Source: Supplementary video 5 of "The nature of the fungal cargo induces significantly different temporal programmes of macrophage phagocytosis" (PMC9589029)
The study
The authors film thioglycollate-elicited peritoneal macrophages from C57BL/6 mice with several fungi, live, heat-killed or antibody-coated, and compare the steps of phagocytosis.

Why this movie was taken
It is one of six representative movies of fungus-macrophage interactions. The caption does not name the fungus. From the file order and the small round cells it is probably live Aspergillus fumigatus spores, but this is unsure; acapsular Cryptococcus neoformans (cap59Δ) is another possibility. Macrophages and fungi were mixed 1:1. Left: LysoTracker Red, marking acidic compartments (red-orange). Middle: transmitted light. Right: overlay. Single-plane spinning-disk images. The printed clock runs from 0 to about 3 h 05 min; imaging began about 30 min after mixing. The methods state one image every 2 min, but clock and frame count suggest about 1 min. The scale bar has no stated length.

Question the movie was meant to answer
How do the macrophages and fungal cells interact over time, and does the LysoTracker signal around any fungal cells change?

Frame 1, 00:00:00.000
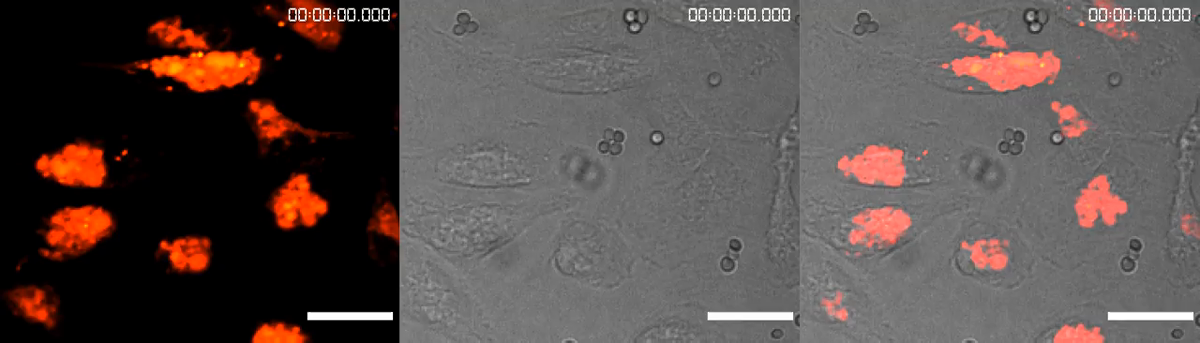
Thioglycollate-elicited macrophages here share a dish with fungal cells, probably resting *Aspergillus fumigatus* conidia, though a small yeast is possible. In other work, macrophages recognise exposed wall sugars such as β-glucan through receptors like Dectin-1, then push actin-driven membrane around the particle and seal it in a phagosome. The phagosome acidifies through the V-ATPase and fuses with lysosomes. LysoTracker, a weak base, is trapped where pH is low, so a ring forming around a fungus would suggest a phagosome that has acidified or fused with lysosomes. A fungus lying above or below the lysosomes could mimic overlap in a single plane.

About 30 minutes after mixing, the macrophages are adherent and well spread, some spindle-shaped. Their acidic compartments are packed into dense, lumpy central clusters, probably around the nucleus, with a few vesicles scattered outward and a thin labelled extension from one cell. This suggests a large lysosomal store already in place. The fungi are small, smooth-edged and round, single or in groups of two to four, with no hyphae. Most lie away from the labelled clusters and look unengulfed. One single cell touches the edge of a macrophage's acidic cluster without a clear ring, so whether it is attached or already inside remains open.

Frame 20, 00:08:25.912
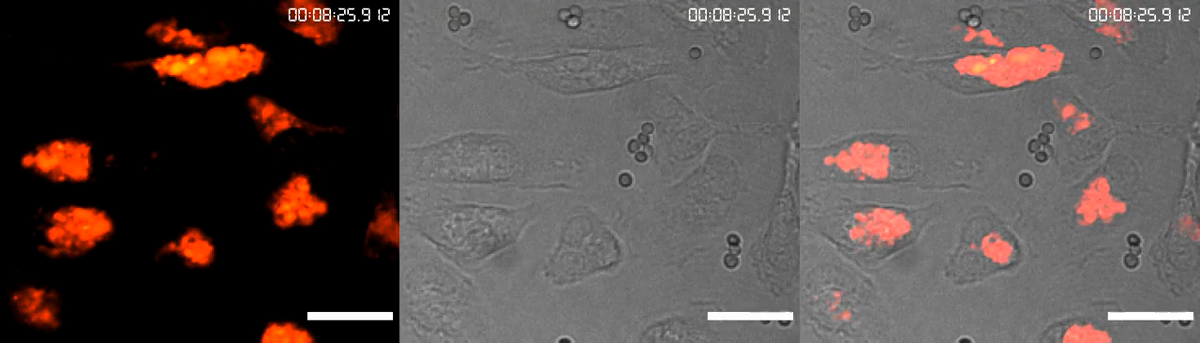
The macrophages are actively remodelling, and several fungi are moving relative to them, but no phagosome is visibly acidifying yet. One macrophage withdraws its margin and rounds up by about 4.5 minutes, then respreads into a new angular shape by 8.5 minutes. Its lysosomes gather into a compact mass with a short trailing arm, probably through actomyosin contraction followed by renewed protrusion. A neighbour elongates and its lysosomes shift to one side, ending sharply at a clear zone that is probably the nucleus.

One fungal group travels steadily to the edge of a macrophage's acidic cluster, while the other groups stay nearly in place, arguing against stage drift. Surface tethering and cortical actin flow could carry it, though passive rolling is possible. The group of four also moves toward the single cell noted earlier, until the two are hard to separate. No LysoTracker ring surrounds any of these fungi, so contact is clearer than uptake.

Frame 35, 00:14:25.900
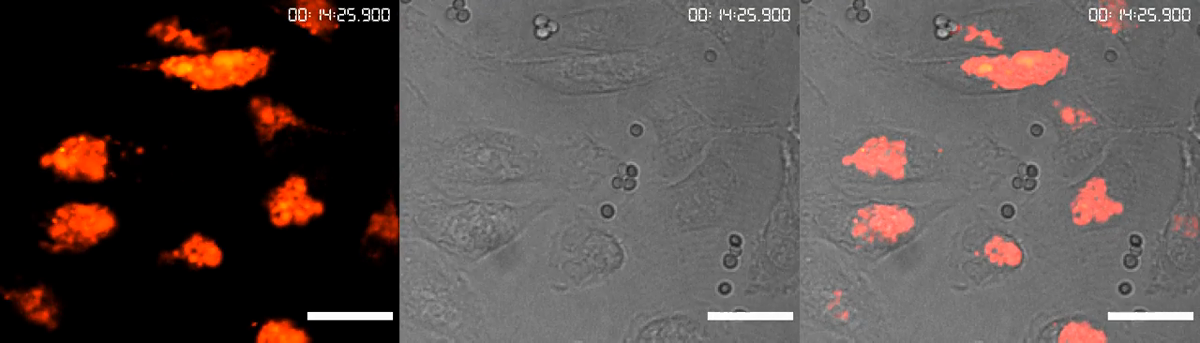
The macrophages are still probing and migrating, and the fungi remain loosely held at best. The macrophage whose lysosomes end sharply beside the clear zone has advanced toward the central fungi. Its whole acidic mass moves with it, mostly before 12.5 minutes, and delicate membrane texture, probably lamella or ruffles, lies between it and those fungi. A few LysoTracker-positive vesicles lie beyond the clear zone, but they brighten and fade, so they may only be crossing the focal plane.

The single fungus that had joined the central group comes away again by 10.5 minutes and by 14.5 minutes lies alone nearer the next macrophage. The group of four stays together, one member faint because it is out of focus, and another single fungus lies apart from it. Membrane tugging could have separated the single, but so could weak adhesion and fluid movement. The trio that reached an acidic cluster slides along it and now sits at its tip, still touching, so contact there is kept, although nothing shows uptake.

No fungus has gained a LysoTracker ring. Small dark gaps in one lysosomal cluster look narrower than a fungus and are probably unlabelled vacuoles.

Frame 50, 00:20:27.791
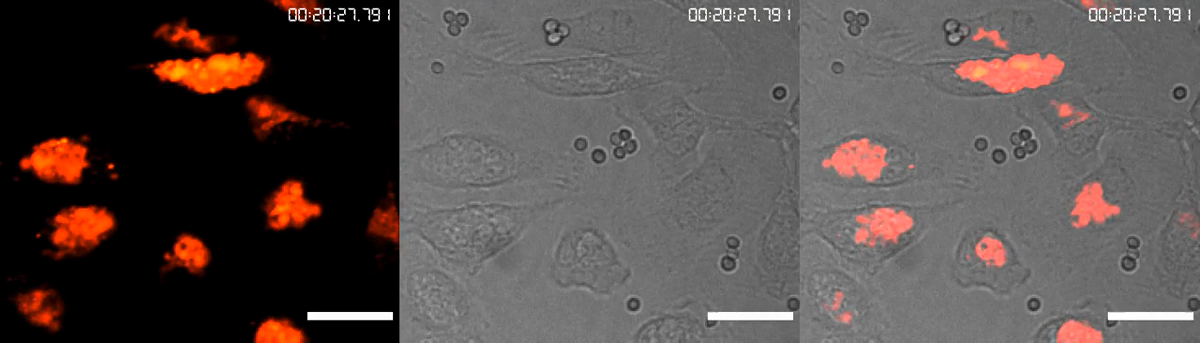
The macrophages keep changing shape and shifting their lysosomes, but still show no clear uptake. The one that had advanced toward the central fungi now backs away. Its acidic mass retreats steadily from them, mostly after 16.5 minutes, so that advance was exploratory rather than committed. A few LysoTracker-positive vesicles persist beyond its clear zone and end up closer to the main mass, which favours real organelles, perhaps drawn inward along microtubules. The small rounded macrophage spreads a broad, angular skirt, probably an actin-driven lamella, while its trailing lysosomal arm shortens.

The fungi remain mobile. The central ones regroup, with a lone cell rejoining its neighbours in the last two minutes. Another fungus leaves the trio beside the right-hand macrophages and reaches the edge of the lowest one. Weak tethering or fluid drift could explain both; images about two minutes apart hide the exact paths.

No fungus gains a LysoTracker ring. The dark gap in the small macrophage's cluster persists, but is too narrow for a fungus.

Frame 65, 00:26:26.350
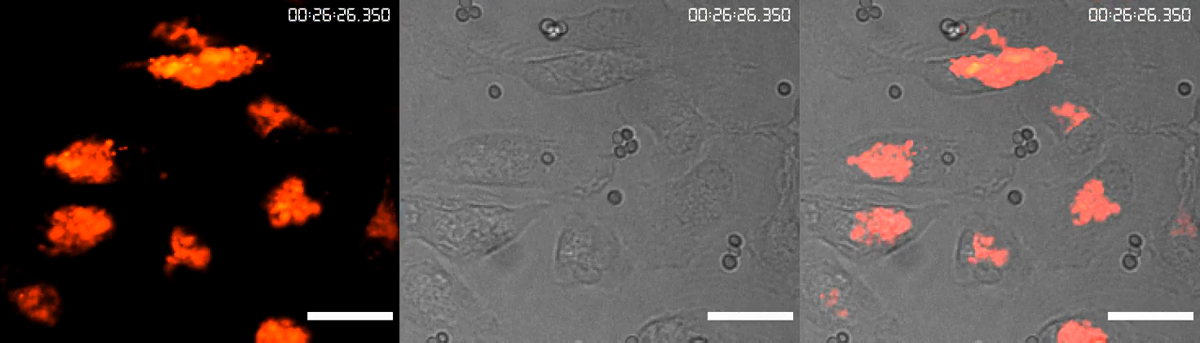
The left-hand macrophage is probing the central fungi again. Its whole acidic mass moves back toward them throughout the interval, while a fungus leaves the central group and moves steadily the other way, reaching the macrophage's leading margin. By about 24.5 minutes, fine membrane folds lie around these fungi. One explanation is that this fungus is stuck to an actin-rich lamella and carried rearward by cortical flow, but rolling could look the same. Two faint LysoTracker-positive vesicles lie near it without forming a ring, so attachment is plausible and acidification is not evident.

Another central fungus shifts away and then partly returns, and one near the spindle-shaped macrophage jumps toward it within two minutes, which suits loose particles. The remaining central group stays together.

The small macrophage draws in part of its skirt, and its lysosomes spread into an irregular, branched mass. The dark gap opens outward, so it was probably just space between lysosomes rather than a stable vacuole.

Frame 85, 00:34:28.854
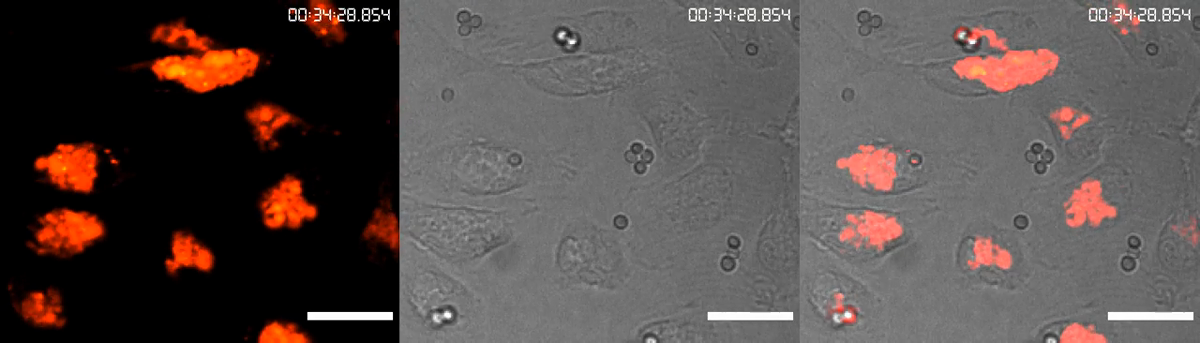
The left-hand macrophage now handles its fungus as attached cargo. It backs away from the central fungi, mostly after 30.5 minutes, and the fungus travels the same way and ends closer to its lysosomes, over the cell body. Shared motion argues against loose rolling and favours firm binding, perhaps already internalisation, with cortical flow or microtubule motors drawing it inward. By 32.5 minutes small LysoTracker-positive vesicles lie at or beside it. They could be early lysosome contacts, but there is no complete ring, so acidification remains unproven.

Elsewhere contact is less committed. A pair of fungi reaches the lower-left macrophage within the last two minutes, and the group above the spindle-shaped macrophage shifts against the lysosomal arm beside it, which probably belongs to a neighbouring cell with its own nucleus. Both look bright and refractile, so they may sit above the focal plane, and their LysoTracker overlap may be vertical. The single fungus near the spindle-shaped macrophage jumps away, confirming it was unbound.

The lysosomes of the macrophage at the upper right, which had moved out of view, return from about 32.5 minutes.

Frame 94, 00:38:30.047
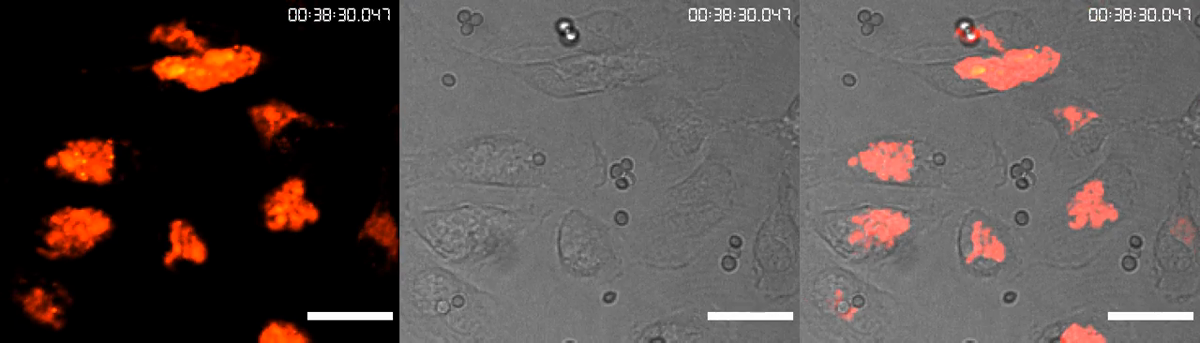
The left-hand macrophage still carries its fungus but is not bringing it closer to its lysosomes. The cell reverses toward the central fungi, with most of the shift after 36.5 minutes, and the fungus goes with it, which strengthens the case for attachment. The gap between fungus and acidic mass widens slightly early on, and the nearby LysoTracker-positive vesicles fade, so the inward transport suggested earlier was not sustained. Surface binding or an unacidified phagosome would both fit.

By 38.5 minutes a thin curved edge, probably this cell's lamella, has formed beside the central fungi as they rearrange and shift toward it.

At the lower-left macrophage, the pair loses its refractile brightness by 36.5 minutes and lies over the cell in focus. One member, dark-rimmed, sits in a gap in the acidic cluster that is edged by dim LysoTracker signal almost all round by 38.5 minutes; its partner looks pale. A fungus inside the cell would push lysosomes aside like this, but the cluster had a similar gap before the pair arrived, so uptake is likely rather than shown. The small macrophage withdraws its skirt into a compact outline, suggesting contraction.

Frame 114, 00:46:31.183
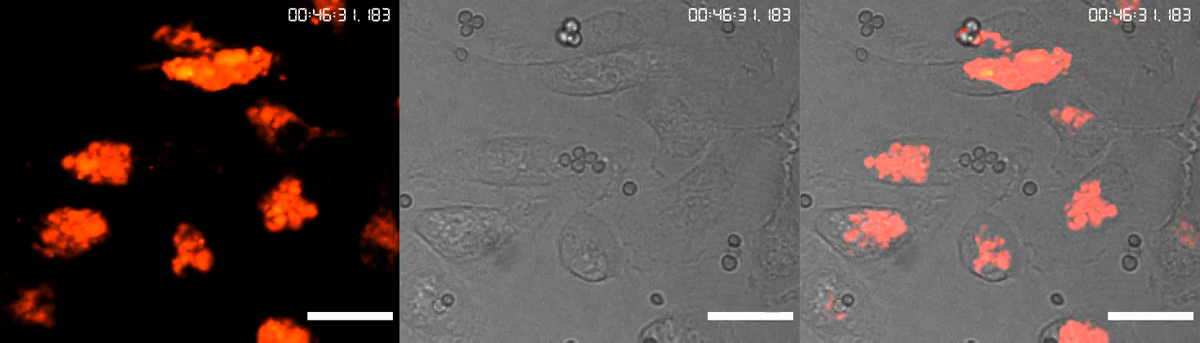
The left-hand macrophage gathers the central fungi onto itself. The group of four first shifts slightly away. Between 42.5 and 44.5 minutes it swings toward the cell, briefly looking tilted and refractile, and by 46.5 minutes it lies flat beside the fungus the cell was already carrying, making a cluster of five over the lamella. The cell also advances, but the group travels farther, so retracting membrane probably pulled it in; tumbling in the medium remains possible. The carried fungus moves outward relative to the acidic mass, so it is not yet being delivered to the main lysosomal store.

LysoTracker-positive vesicles gather around the carried fungus at 42.5 minutes and line up between it and the acidic mass at 44.5. By 46.5 minutes only a very faint, incomplete outline remains around it, the first hint of acidic membrane there, while the four newcomers have none. Vesicles passing near the fungus could look the same.

At the lower-left macrophage the dark-rimmed fungus still sits among the lysosomes, with its pale partner beside it, so the pair has stayed together at slightly different depths. The small macrophage's lysosomes loosen into a branched mass as it broadens.

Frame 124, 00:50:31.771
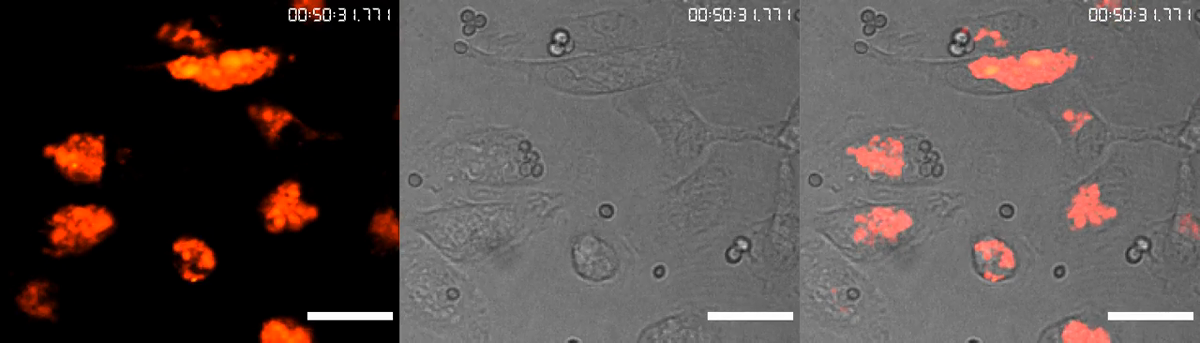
The left-hand macrophage now draws the whole five-fungus cluster inward. Most of this happens by 48.5 minutes, as the cell backs away and shortens. Its acidic mass moves the same way but less far, so the gap to the fungi narrows. By 50.5 minutes the group lies over the cell body, which fits retrograde actin flow or membrane retraction pulling on bound cargo.

A dim, roughly fungus-sized LysoTracker patch with small vesicles appears by 48.5 minutes over the fungus nearest the lysosomes, which turns pale in transmitted light while the other four stay dark-rimmed; this is probably the fungus the cell carried first. The patch is still there at 50.5 minutes, having moved with it. This is a candidate for lysosome recruitment or weak acidification around a fungus, so surface binding alone is less likely for this one. It is far fainter than the lysosomes and not a clear ring.

The small macrophage rounds up, its lysosomes curving around a clear oval body, probably the nucleus. A thin process from the spindle-shaped macrophage now reaches a lone fungus, suggesting contact.

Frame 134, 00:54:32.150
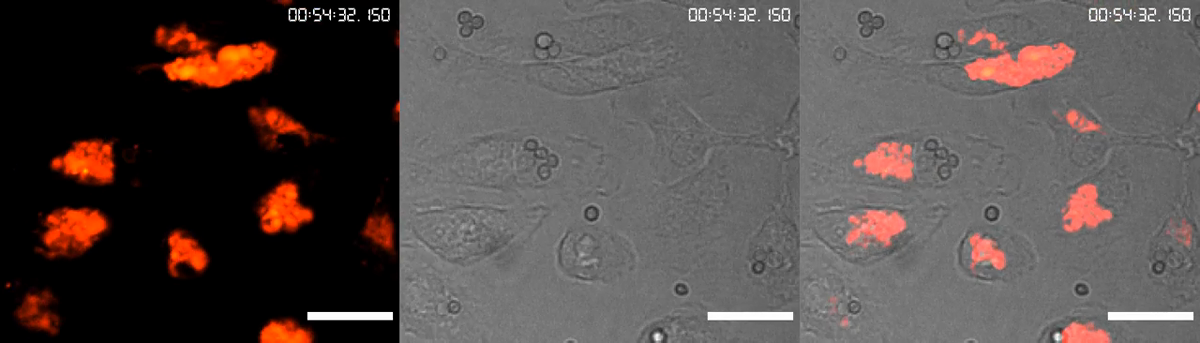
The left-hand macrophage gives the best evidence so far of an acidifying fungal phagosome. The dim LysoTracker patch becomes an arc with a bright spot at 52.5 minutes, then a faint, nearly closed, fungus-sized ring by 54.5 minutes, at the pale fungus nearest the lysosomes. The ring has moved with the cluster as the cell edges forward, so a chance focal crossing is less likely. Small lysosomes may be docking on a phagosome membrane. The signal is far dimmer than the lysosomes, as expected if only a thin acidic space surrounds a solid particle. The other four fungi have no ring, so any internalisation of them is unproven.

The far-right macrophage meets three refractile fungi at its margin at 52.5 minutes. By 54.5 minutes they have dropped into focus: one is dark-rimmed at the cell's edge and a pale body lies beside it over the cell, so capture has probably begun within two minutes.

The small macrophage respreads by 52.5 minutes, and its lysosomes gather to one side of the clear oval body, which persists and is probably the nucleus. A lone fungus stays near its margin.

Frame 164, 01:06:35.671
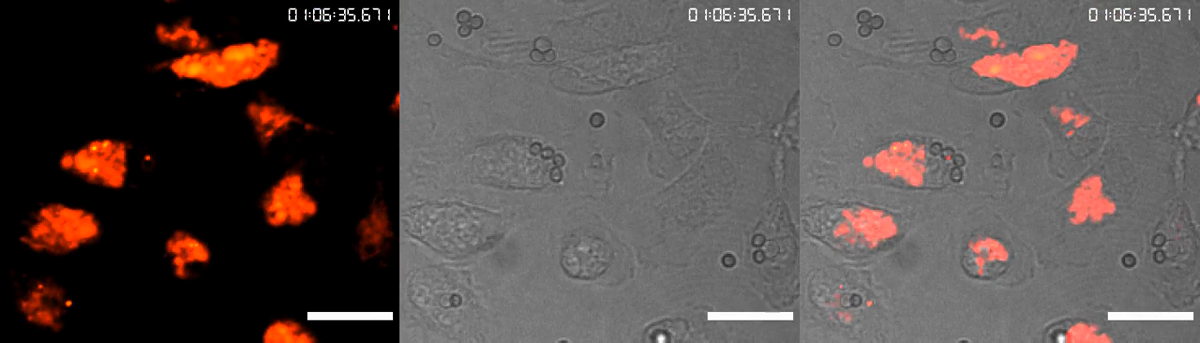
Two macrophages now hold a fungus inside a LysoTracker-lined compartment. The far-right macrophage, which met its trio about 52.5 minutes, shows a partial rim at 58.5 and a closed, fungus-sized ring by 60.5, six to eight minutes after contact. By 62.5 minutes the ring coincides with a pale fungus lying just inside its two dark-rimmed companions, and it stays on it through 66.5. V-ATPase activity and lysosome fusion would produce such a rim; the companions have none.

The left-hand macrophage keeps its fainter ring. It is closed at 56.5 minutes around the pale member of the five, breaks up around 58.5 as the cluster tilts, then is round again at 62.5 to 64.5 and carries a brighter spot by 66.5, perhaps a small lysosome docking. It moves with cell and fungus throughout, so focus probably explains the interruption. The other four fungi are dark-rimmed and unringed, but they may lie outside the fluorescence plane.

The lone fungus near the small macrophage leaves its margin from about 60.5 minutes and is well away by 64.5; that contact was not uptake. At the lower-left macrophage, a bright LysoTracker-positive vesicle lies beside its visible fungus.

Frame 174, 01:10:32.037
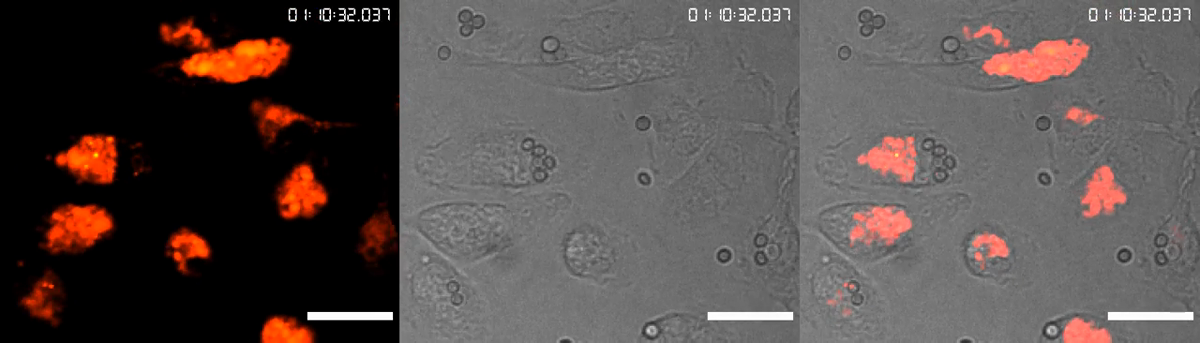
Both ringed fungi stay in their acidic compartments. In the left-hand macrophage the faint LysoTracker ring still surrounds the pale member of the five at 68.5 minutes, with a bright spot on one side. At 70.5 minutes it remains, with several bright puncta against it, so small lysosomes are probably arriving rather than the compartment dispersing. The cell spreads membrane on the side away from the fungi, and after 68.5 minutes its acidic mass and the cluster shift that way together, so the cargo stays attached. In the far-right macrophage the ring around the pale fungus blurs at 68.5 minutes and is closed again at 70.5, which fits a focus change.

At the lower-left macrophage two fungi are distinct again, so the missing partner had been out of focus rather than lost.

The lone fungus reaches the margin of the upper right-hand macrophage, mostly by 68.5 minutes. A second fungus, first distinct near the left-hand cluster, arrives close by two minutes later. Neither gains a ring, and these fast moves suit loose drift. That macrophage's lysosomes extend along a lengthening thin process, probably on microtubules.

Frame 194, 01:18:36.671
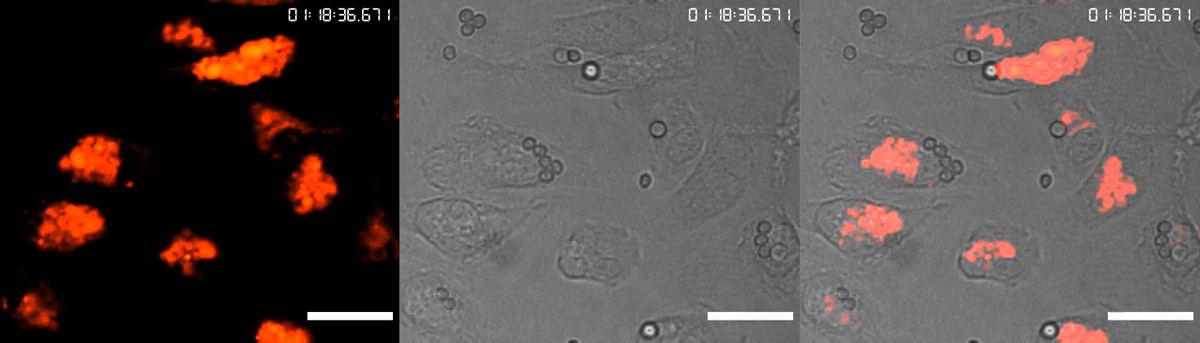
The far-right macrophage gives the clearest fungal phagosome so far. Its LysoTracker ring is closed around the pale fungus from 72.5 to 78.5 minutes and keeps beside the companions as they shift. A lone fungus disappears between 72.5 and 74.5, when a new one reaches this cell's margin; by 76.5 it stands in line with the other two, unringed.

The left-hand macrophage still holds its five fungi. Bright puncta crowd the pale fungus at 72.5 minutes, a dim disc lies over it at 74.5, a ring surrounds it at 76.5, and the signal is weak by 78.5. Over the same minutes this fungus changes from pale to dark-rimmed, so it is probably moving out of the fluorescence plane rather than losing its acid. The fungi end in a looser chain toward the cell margin, so inward transport has not continued.

Beside the spindle-shaped macrophage, the three fungi that were loosely grouped there tumble. By 78.5 minutes one has separated and lies refractile at the tip of the cell's lysosomes, probably above it.

The small macrophage respreads mostly between 74.5 and 76.5 minutes, its lysosomes widening into a band as it flattens.

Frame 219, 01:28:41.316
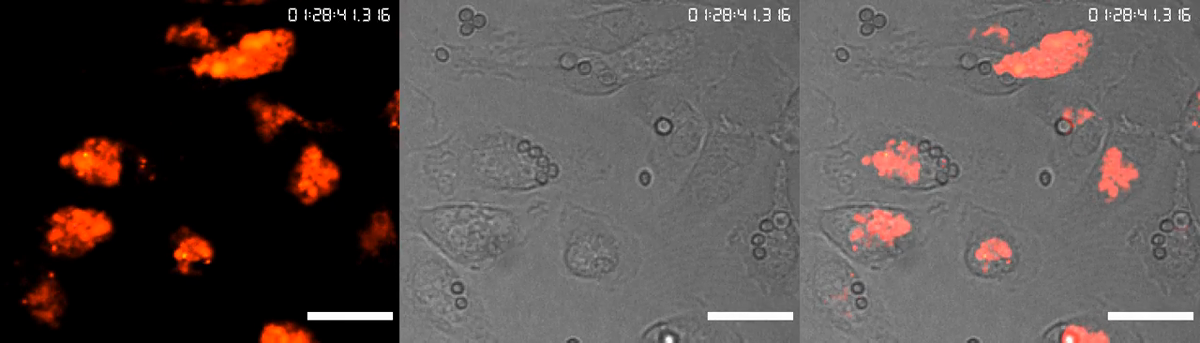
The far-right macrophage moves its phagocytosed fungus through the cell. The pale, ringed body travels past its three dark-rimmed companions, from the end of the row near the nucleus to the opposite end near the thin process, between about 80.5 and 86.5 minutes. Lysosomal signal hides the ring on the way; at 86.5 it is closed around the fungus again. Its bright refractile look while rising through the cell is that of a solid fungus, not an empty vacuole. Transport on microtubules is likely; cell flow could also do it.

The left-hand macrophage spreads past its five fungi. A thin lamella edge lies beyond the cluster by about 82.5 minutes and is clear through 86.5. Loose LysoTracker loops at 82.5 give way to discrete puncta among the fungi, so small lysosomes probably move there, but no single ring persists now that all five are dark-rimmed.

Beside the spindle-shaped macrophage, the refractile fungus comes into focus over the cell by 84.5 minutes and indents the edge of its lysosomes by 86.5, so it has probably entered. Its two companions remain close outside. The small macrophage withdraws its skirt and rounds up by 84.5 minutes, probably through actomyosin contraction.

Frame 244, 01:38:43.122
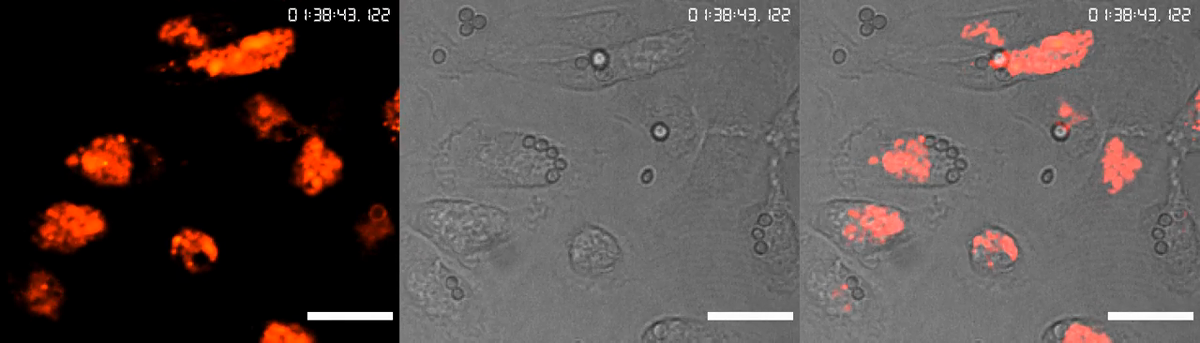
The far-right macrophage keeps its fungus in an acidic compartment. Overlapping lysosomes hide the LysoTracker ring at 88.5 to 92.5 minutes, while the fungus beneath stays visible as a bright-centred body. From 94.5 to 98.5 the ring is closed and sharp at that same place, so it has been re-exposed rather than newly formed. The three dark-rimmed companions have no ring.

The left-hand macrophage shifts its acidic mass and five fungi together toward its fungal side, so they remain held. A lamella extends beyond the fungi around 94.5 minutes. The puncta among the fungi dim into a loose arc along the chain, which also follows the edge of the probable nucleus, so it does not yet separate vesicles from fungal compartments.

Beside the spindle-shaped macrophage, the fungus that had settled stays over the cell, faint and still indenting the lysosomes. A different fungus, one of its two outside companions, turns refractile by 92.5 minutes as it rides up over the cell, and stays so; the other lies dark-rimmed at the tip of the lysosomes. The small macrophage's lysosomes curve around its clear oval body, probably the nucleus.

